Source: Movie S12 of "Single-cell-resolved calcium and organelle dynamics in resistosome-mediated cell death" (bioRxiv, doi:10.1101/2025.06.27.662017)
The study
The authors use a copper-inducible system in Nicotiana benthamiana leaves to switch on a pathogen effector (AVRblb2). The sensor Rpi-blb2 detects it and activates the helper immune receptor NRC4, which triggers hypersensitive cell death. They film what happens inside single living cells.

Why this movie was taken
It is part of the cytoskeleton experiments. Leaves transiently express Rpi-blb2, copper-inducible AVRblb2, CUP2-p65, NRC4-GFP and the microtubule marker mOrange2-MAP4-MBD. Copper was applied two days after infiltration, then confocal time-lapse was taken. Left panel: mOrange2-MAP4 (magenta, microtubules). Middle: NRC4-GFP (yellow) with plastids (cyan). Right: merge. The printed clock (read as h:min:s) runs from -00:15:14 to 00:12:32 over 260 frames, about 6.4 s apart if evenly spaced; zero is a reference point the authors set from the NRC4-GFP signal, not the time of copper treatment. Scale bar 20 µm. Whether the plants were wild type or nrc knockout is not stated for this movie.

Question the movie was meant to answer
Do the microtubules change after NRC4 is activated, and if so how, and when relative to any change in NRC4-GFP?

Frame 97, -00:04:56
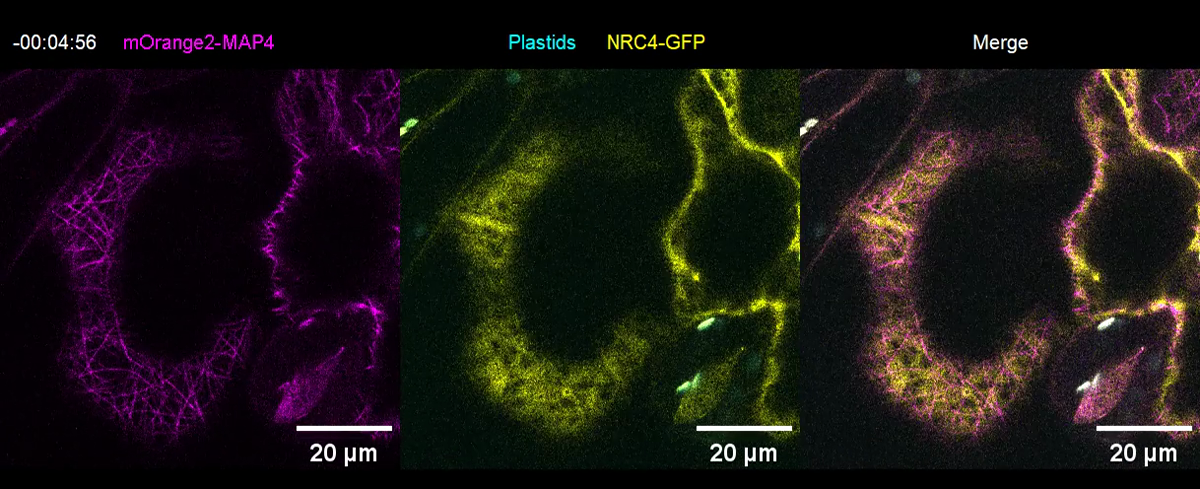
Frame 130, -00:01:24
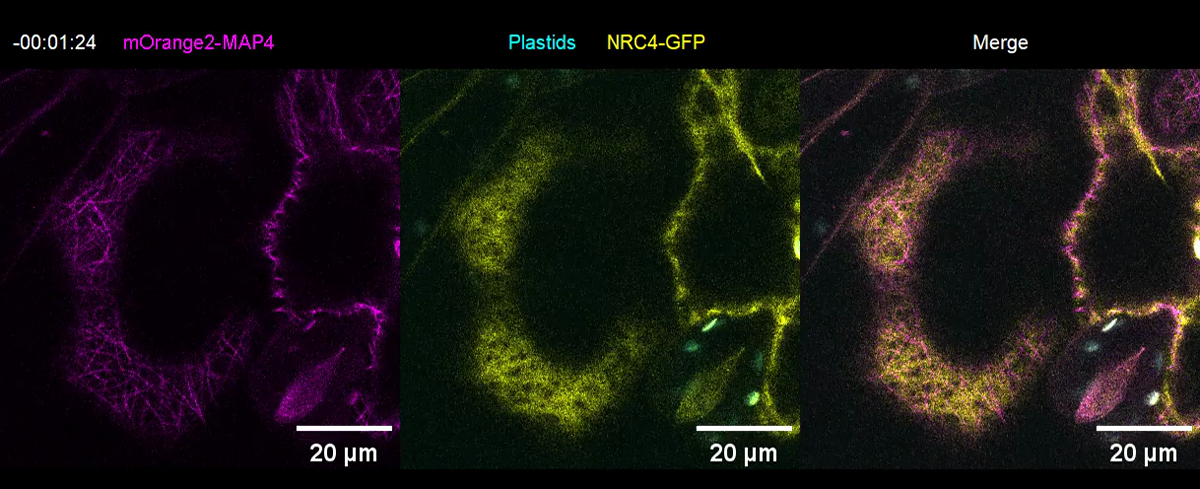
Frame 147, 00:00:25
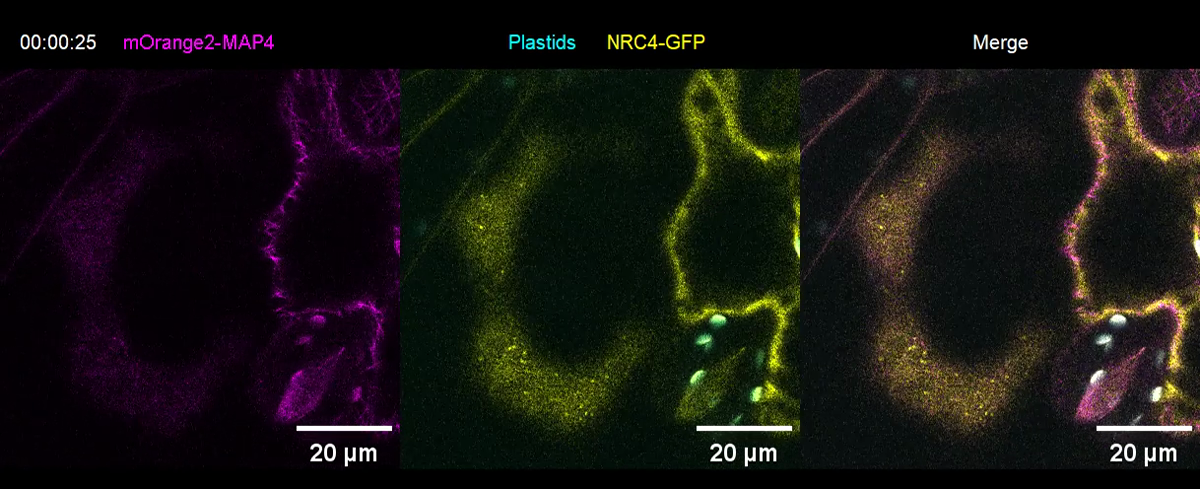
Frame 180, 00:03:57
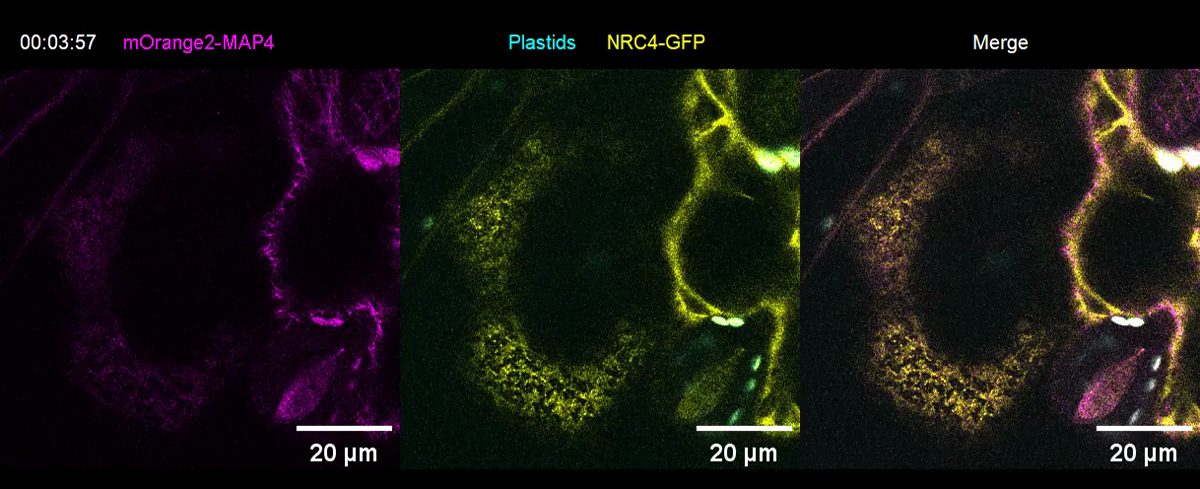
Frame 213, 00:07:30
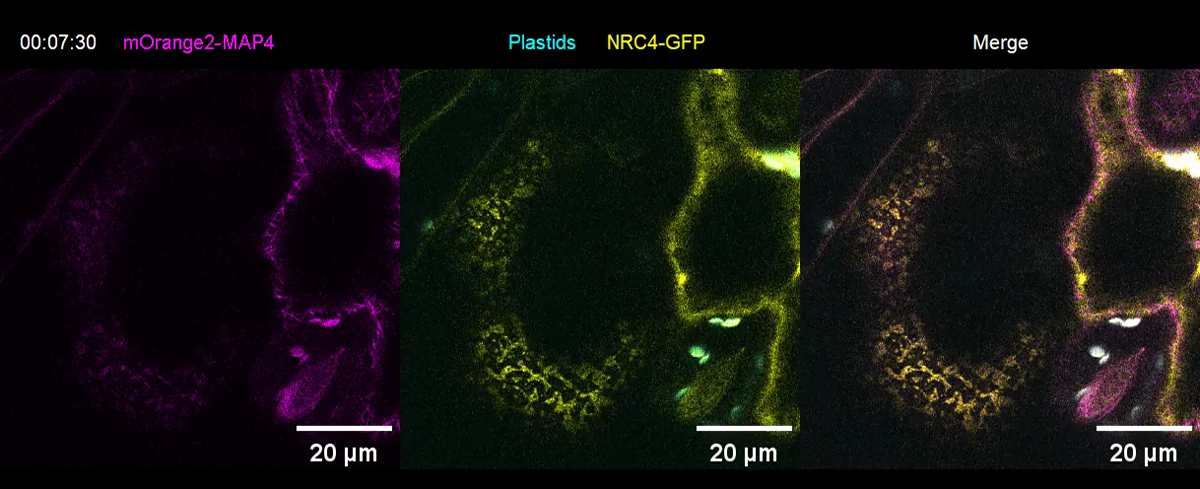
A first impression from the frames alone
NRC4 lines appear along the courses of microtubules that have just disappeared. Seen: after the MAP4 filaments are gone, NRC4-GFP forms thin oblique lines as well as dots (clear around +01:23 to +02:08). Earlier notes found that they match the last pre-collapse array better than older arrays. Inference: the cortex may keep a memory of microtubule positions, such as membrane domains, ER contact sites or linker proteins, on which NRC4 assembles. Alternatively, NRC4 may coat persisting microtubules that have shed MAP4, so the filaments never depolymerised. The background does not predict a microtubule-patterned resistosome distribution.

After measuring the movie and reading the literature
NRC4 lines mark recently lost microtubules
In two dying leaf cells the microtubules fade and within about a minute and a half the immune receptor NRC4 forms fixed lines, most of them where microtubules had lain; the authors already report this, and why it happens is untested.

NRC4 is an immune receptor that, once triggered, assembles at the cell edge and kills the cell. The first reader saw NRC4-GFP lines where microtubules had just vanished. The tests that would establish why - a tubulin label, sequential channels, and oryzalin or taxol before copper - cannot be run on this material, so only the pattern is tested here.

The pattern is real in 2 of 2 cells with a microtubule marker. In Movie S12, pooled overlap between the lines and the last MAP4 array exceeds every shift and rotation tried (peak r 0.315, shifted maximum 0.114). Movie S13 repeats it (0.454 against 0.190). It is not universal: 5 of 9 S12 lines individually beat 95% of shifted arrays and 3 clearly do not; in S13 all 4 have high coverage but only 2 pass. NRC4 dots are also somewhat enriched on former microtubules.

The claim that the last array fits best was confounded by a 3-4 px drift. After registration it holds: r rises from 0.225 for the first array to 0.304 for frames 127-132, and older arrays add almost nothing. Lines are half formed about 80 s after half the MAP4 pattern goes in S12, and about 45 s in S13, where they start before the last filaments fade. NRC4 lines also form without MAP4, in Movies S3 and S11.

The lines sit about one pixel off the MAP4 array, while same-time signal in the two channels peaks near zero offset. I infer that crosstalk explains most of the late MAP4-channel lines, so these do not show that microtubules persist; equally, loss of MAP4 does not show that tubulin depolymerised. Membrane memory and NRC4 coating of surviving microtubules both stay open. LifeAct overlap in S11 is also above most shifts, so actin is not excluded.

The source paper already reports the finding: its text says NRC4 filaments arose where microtubules had been, Movie S13 is captioned so, and Fig. S9C-D plots it. It leaves the relationship open.

One tentative addition was not found in the passages read. The faint array left at the very end of collapse predicts the lines beyond the full array (with same-time GFP removed, 0.145-0.159 in S12 at 139-143, null maxima 0.069-0.072; 0.275 in S13 frame 22, null maximum 0.141; pre-collapse controls near zero). Earlier collapse windows stay below the null maximum, and single lines are mixed: 3 of 8 in S12 at 139-141 and 3 of 4 in S13. I hold it at 0.3.

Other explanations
1. mOrange2 crosstalk into GFP making the lines: about 0.02. Lines grow as MAP4 vanishes, offset about 1 px. Crosstalk or shared signal probably does explain most of the apparent coalignment before activation; the rising S12 slope (0.07 to 0.58) is not explained by constant bleed-through, so this is not settled.
2. Chance overlap with a dense mesh: about 0.05 for the pooled result; it cannot be excluded for the individual lines that fail.
3. Membrane or cortical memory after full depolymerisation: about 0.3. Fits the 45-80 s lag; no direct evidence.
4. NRC4 coats microtubules that persist but lost MAP4: about 0.35. Fits straight immobile lines; late MAP4-channel lines cannot count, because they peak at zero offset like crosstalk.
5. Actin templating: about 0.15. S11 line pixels on LifeAct ridges 59-69% before or at onset, shifted 30-34%, max 52-62%; above most shifts, so not excluded. Shared cell edges and crosstalk may inflate it; by eye several lines cross or lie away from bundles.
6. ER: about 0.05. S14 ER becomes dots, no matching line array seen; not measured.
7. MAP4 overexpression making the lines: about 0.02, since S3 and S11 have lines without it.
3-6 are subdivisions of, or alternatives to, the best reading and overlap.

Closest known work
Nearest: the source preprint 10.1101/2025.06.27.662017 (opened): the same finding, stated, captioned and plotted. Left over: overlap statistics, the per-line count, the crosstalk caveat, and a tentative survivor preference.
PMC12310787 (opened at passages): metacaspase 5 bound to microtubules in hypersensitive death; different protein, no lines appearing on vanishing filaments in the passages read.
PMC10410763 (opened at passages): NRG1/NRC4 puncta at the plasma membrane; no filament or microtubule passage returned.
Not opened, search openings only: PMC5004006 (oryzalin in wheat hypersensitive response); PMC3865431 (microtubules and membrane domains in xylem).

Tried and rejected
Unregistered older-array comparison (drift). NRC4-microtubule coalignment before activation (zero-offset peak suggests crosstalk). Late MAP4-channel lines as proof of persisting microtubules (zero-offset peak). Neighbour-cell bleed-through control: mixed (S13 slopes 0.09-0.13 left, near 0 or negative right; S12 0.19-0.26 but confounded by cytoplasm). Whole-field LifeAct correlation: uninformative (shifted SD 0.16-0.20). Survivor preference early in collapse: not supported; in S13 the brightest quartile ran the other way (0.265 on, 0.317 off). Survivor negative control: pre-collapse windows gave -0.04 and -0.02, as they should. A check failed on an import.

